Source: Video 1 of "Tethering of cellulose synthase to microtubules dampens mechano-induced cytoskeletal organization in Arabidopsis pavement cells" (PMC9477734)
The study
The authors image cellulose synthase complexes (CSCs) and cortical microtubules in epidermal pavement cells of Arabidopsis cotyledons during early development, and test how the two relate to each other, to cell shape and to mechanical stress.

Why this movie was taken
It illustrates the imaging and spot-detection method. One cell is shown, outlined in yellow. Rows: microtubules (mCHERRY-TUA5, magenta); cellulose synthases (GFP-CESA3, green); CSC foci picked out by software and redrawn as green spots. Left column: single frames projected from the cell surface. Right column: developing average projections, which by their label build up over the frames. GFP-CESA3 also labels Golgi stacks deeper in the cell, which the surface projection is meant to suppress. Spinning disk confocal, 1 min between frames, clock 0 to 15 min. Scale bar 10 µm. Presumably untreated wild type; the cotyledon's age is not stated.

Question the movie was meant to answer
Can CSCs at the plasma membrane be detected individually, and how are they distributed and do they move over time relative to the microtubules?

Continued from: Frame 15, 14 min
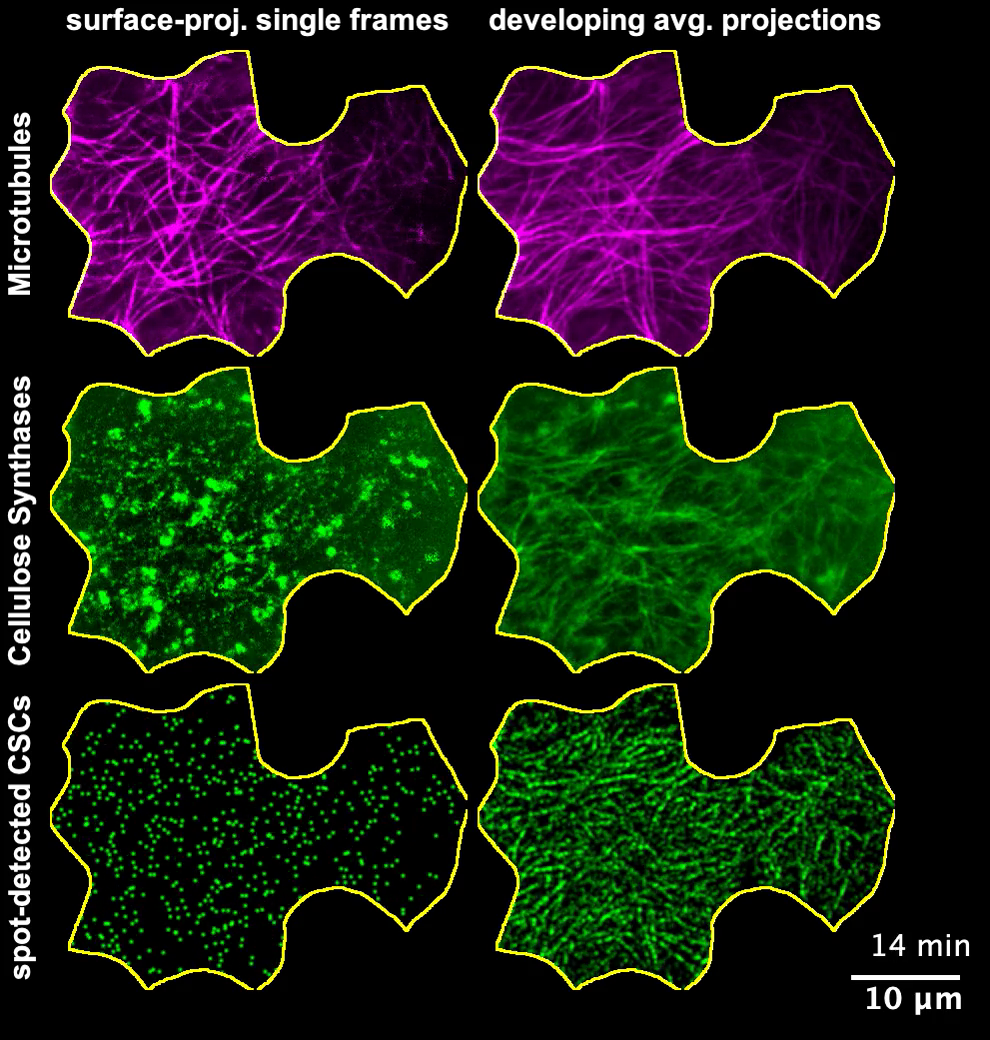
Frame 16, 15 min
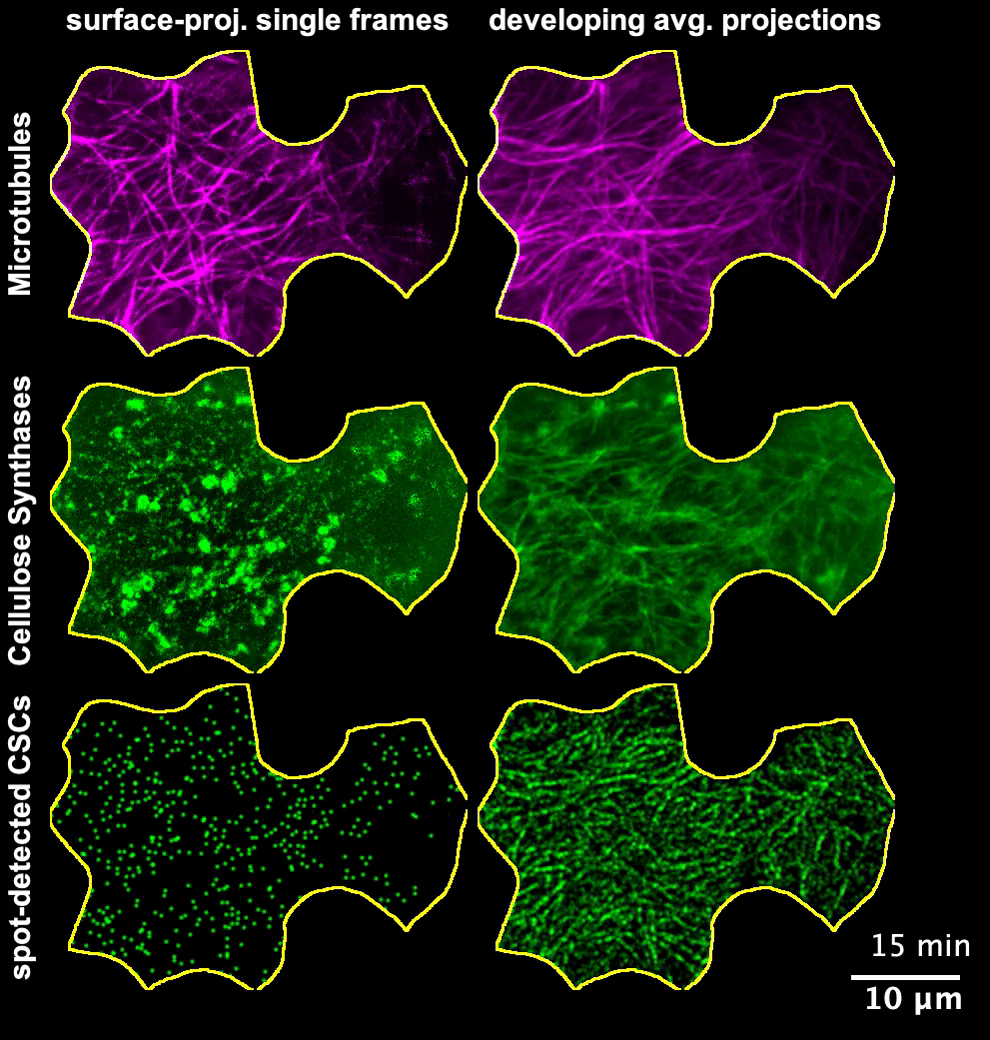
The CSCs finish the movie moving along the turned mid-body array: steps in the last 2 min point at about 33° off the line between body and neck, and the microtubules lie at about 31°. The 16-frame average still shows mainly the earlier paths. Over the whole movie, body foci coincide best with where microtubules lay 2 to 3 min earlier, less well with those of the same moment, and less again with those that appear later. So tracks come first, and complexes stay on their paths for a while after the microtubules move on. At about 0.2 µm per minute a complex would have travelled about 3 µm, so longer streaks combine several complexes.

In the body, the steep microtubule bundle persists, the oblique one can still be traced to the neck, and the tangled centre opens into crossing bundles. Golgi stacks gather in an oblique band through the lower body, with a new group at the neck.

Detected foci thin further in the outer lobe, to less than a third of their density at 3 to 4 min, as TUA5 fades and grainy patches appear in both channels. Foci also drop in the body by about a quarter from 12 min. CSCs stay at the membrane for about 20 min in such cells (PMC10043484), so lost focus or a projection fault is likelier than mass internalization.

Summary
This pavement cell is building its outer wall with CSCs that move through the plasma membrane along a dynamic microtubule array. From other work, CSCs arrive from the Golgi, are propelled by cellulose polymerization, and can be guided by CSI1-linked microtubules. At 0 min about 500 CESA3 foci, roughly 0.7 per µm², are spread across body and lobe. They then shift about 0.2 µm per minute along the local microtubules, with no matching movement across them, close to the 0.19 µm per minute reported for such cells (PMC10043484). By 4 min many dashes are 1 to 1.5 µm long, including the width of a spot; from about 8 min, rows overlap.

The array is not fixed. A mid-body tangle at 4 min opens by 6 min, and an oblique bundle strengthens until 12 min, turning the mid-body array by about 20° between 7 and 10 min. CSC steps there keep their old direction until about 11 min and match the array from about 13 min. Larger CESA3 bodies, probably Golgi stacks, regroup within a minute and mask foci, which are about half as dense over them. Foci decline in the outer lobe from about 5 min and in the body after 12 min, which probably reflects focus or projection, not CSC removal.

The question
Largely yes. Discrete CESA3 foci can be detected in single frames throughout the imaged membrane, although Golgi masking and the failing lobe signal make local density unreliable. As a population they move at about 0.2 µm per minute (most between 0.1 and 0.3), parallel to the microtubules; single complexes were not followed from start to finish, and some foci recur at the same spot, either immobile or reusing a path. CSC path directions match the averaged microtubules far better than displaced copies of the array do, best in body and neck and less well in the lobe. Foci also favour microtubules, most strongly those present 2 to 3 min earlier. This order supports guidance, but the overlap is modest, so many CSCs lie off visible bundles. The study's Video 3 shows foci still forming short dashes in an oryzalin-treated cell without microtubule filaments, so movement itself does not need them.

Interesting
CSCs turn about 3 min after the microtubules do. The delay is clear in mid-body and near the neck, in this one cell. Complexes could be redirected at crossings, or new ones delivered along the new bundle while old ones finish their paths. Reported delivery of 2.86 CSCs per µm² per hour (PMC10043484) would replace only about a third of the population in 5 min, so redirection may contribute; that is a guess. Test by photobleaching old CSCs before the array turns, and in *csi1* mutants.

Microtubules fan from the indentations on the body's upper edge and outer side in all frames, while other bundles reorganize, and CESA3 signal stays above the cell's mean at both spots. In other work, indenting regions carry high tensile stress and aligned microtubules (PMC3985187), so these may be stress-aligned, reinforced sites; the CESA3 patches could also be signal from the side walls. Test with katanin mutants, stress changes and CSC-delivery assays.

Probable Golgi stacks repeatedly cluster and disperse within a minute, yet a few hold one place for about 4 min, which could make CSC delivery patchy. The regrouping is clear, but stack identity and any link to delivery are uncertain. Test with a Golgi marker, photobleaching to reveal new CSCs, and actin disruption.

